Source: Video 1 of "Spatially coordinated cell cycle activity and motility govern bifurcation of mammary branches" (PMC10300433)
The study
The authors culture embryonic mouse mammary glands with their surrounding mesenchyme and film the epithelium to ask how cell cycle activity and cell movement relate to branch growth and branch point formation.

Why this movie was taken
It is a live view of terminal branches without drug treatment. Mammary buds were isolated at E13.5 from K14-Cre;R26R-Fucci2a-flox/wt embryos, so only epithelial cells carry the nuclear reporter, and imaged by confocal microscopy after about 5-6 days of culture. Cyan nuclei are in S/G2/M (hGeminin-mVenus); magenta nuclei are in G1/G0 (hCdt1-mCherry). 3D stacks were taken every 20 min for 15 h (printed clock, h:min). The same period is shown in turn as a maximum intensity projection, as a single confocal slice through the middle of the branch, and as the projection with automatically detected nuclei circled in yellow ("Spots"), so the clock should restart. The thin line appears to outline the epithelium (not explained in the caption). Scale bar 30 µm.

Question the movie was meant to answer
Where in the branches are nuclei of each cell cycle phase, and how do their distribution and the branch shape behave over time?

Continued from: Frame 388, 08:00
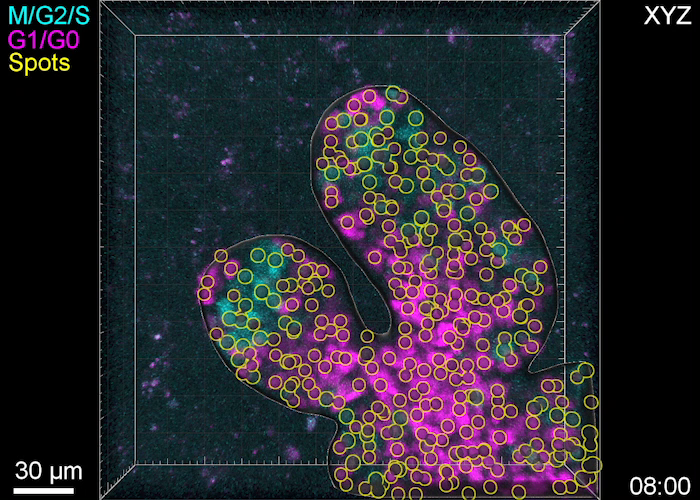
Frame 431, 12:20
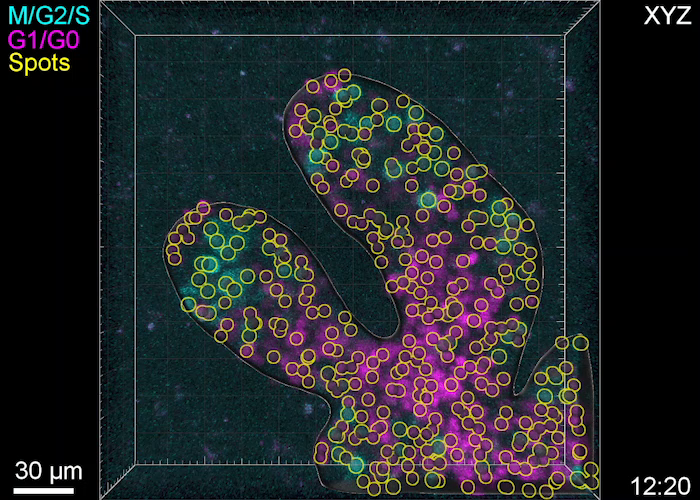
The smaller branch becomes the faster one, gaining about 25 µm from a nearly fixed cleft base, mostly after 10:00. Its Geminin-positive group shifts forward by a similar distance and its Cdt1-positive neck lengthens and thins from about 48 to 39 µm. Nuclei move tipward by about 10 µm in the neck and about 20 µm in the tip, so the neck is stretching and its cells are not simply left behind in G1. Narrowing with elongation suggests cell rearrangement. At 10:00 a Cdt1-positive nucleus lies beyond this tip's outline, so part of the jump by 10:40 is late redrawing.

The larger tip moves about 18 µm, largely by leaning toward its sister. Its Geminin-positive cells are dispersed, with several well back along the outer flank.

The cleft base widens from roughly 15 to 22 µm within G1/G0-rich tissue. This is visible by 09:20, earlier than I implied. Stalk nuclei shift about 10 µm tipward past the base, which itself barely moves, so tissue streams around the branch point. Behind the larger branch, the notch deepens as its base retreats about 15 µm and the neighbouring lobe, which contains Geminin-positive cells, grows outward.

Cdt1 drops by about 40% in one step after 08:00 without any loss of Geminin, supporting an imaging cause.

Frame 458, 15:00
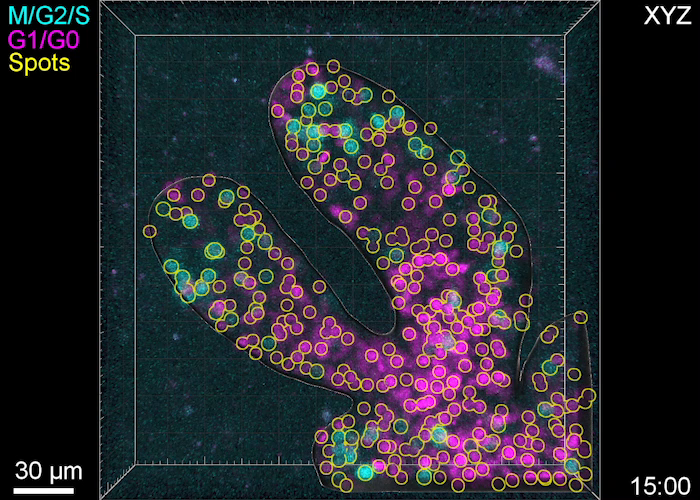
The smaller branch continues to elongate beyond a nearly fixed branch point. Its tip gains about 15 µm, fairly evenly until 14:40, while the larger advances about 10 µm, still leaning toward its sister. In the last 20 min the whole tissue, stalk and lobes included, shifts 3-4 µm the other way, so the apparent standstill after 14:20 is no proof that growth stopped.

In the larger tip, Geminin-positive cells are again grouped toward the front. Those in the smaller tip become fewer and looser, mostly along its outer side. Their area had already begun to fall between 12:20 and 13:00, and is about halved by the end. Marked nuclei look brighter at 13:20 and from 14:00, but dimmer again at 13:40, whereas the unmarked projection stays steady, so this is a display effect. It does not explain the loss, and mitotic exit without full replacement remains the likeliest reading, though no daughters are resolved.

Cells at the cleft base remain in G1/G0, but two greyish nuclei persist deeper in the Cdt1-bright stalk, probably isolated cycling cells or overlap. Behind the smaller branch, the notch deepens by about 11 µm after 13:40, beside a lobe with grouped Geminin-positive cells. This resembles a lateral bud forming, although redrawing may contribute.

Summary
Two mammary epithelial tips grow into unlabelled mesenchyme, their cycling cells concentrated near the ends and a mostly G1/G0 stalk joining them. From 00:00 to about 05:20 both tips advance and the cleft deepens between Cdt1-positive cells, as the smaller branch swings outward; part of the early retreat of its base is the outline catching up with an existing furrow. The base then stays nearly fixed in the field while stalk nuclei shift about 20 µm tipward past it, so tissue seems to stream into the branches around the cleft. The larger branch leans toward its sister; the smaller elongates faster from about 08:20 as its mostly Cdt1-positive neck stretches and thins. Its Geminin-positive group roughly doubles in area between 03:40 and 08:00, stays large until about 12:00, then halves while the tip still advances. Over 15 h each tip ends roughly 60-70 µm further from the drawn cleft base. The apparent halt after 14:20 includes a backward shift of the whole tissue, so a true stall is not shown. Flank notches deepen behind both branches, beside lobes containing cycling cells.

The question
Distribution is answered clearly; its causal link to shape only partly. Geminin-positive nuclei are enriched in both tips at 00:00 and still biased there at 14:20-15:00, mixed with Cdt1-positive nuclei. Cells around the cleft and in the stalk are mainly G1/G0, with scattered cycling cells. The single section at 05:20 shows cycling cells inside the tips, so projection alone does not create this pattern; the spots frames show it through depth. The cycling zone travels with the tips while G1/G0 tissue surrounds the branch point. Nuclei move tipward in a graded way, slowest in the stalk and fastest at the smaller tip, which fits stretching and movement as well as division. In another elongating branch filmed in the same study, tracked cells also move faster toward the tip. Spots are unquantified, detection is incomplete and single-cell tracks are not shown here, so the shares of division and migration remain unseparated.

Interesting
1. The smaller branch's neck narrows from about 48 to 36-39 µm as it lengthens, while its nuclei move tipward, more slowly than those of the tip. This could be convergent extension, or passive stretching behind an advancing tip. Narrowing and graded movement are fairly certain, the mechanism not. Track neck cells in 3D and measure neighbour exchange, with and without actomyosin inhibition.

2. The number of cycling cells and the speed of advance part company. The smaller tip slows between 05:20 and 07:00 as its Geminin-positive area grows by more than a third, then keeps advancing after 12:20 as that area halves. Partly synchronous cycling with growth following after a delay, or advance driven mainly by cell movement, would both fit. The area changes are fairly certain, the explanation not, from one branch. Track divisions in many tips and block S-phase entry acutely while measuring tip speed.

3. Stalk nuclei pass a nearly stationary cleft base. Either the cleft cuts back into forward-moving tissue, or cells at the base are held while others stream by. In mammary organoids, cells slow near a forming cleft [PMC10112963]. The relative motion is fairly certain, though the outline was redrawn; the cause is not. Film the cleft with labelled mesenchyme and matrix, and track cells entering and leaving it.

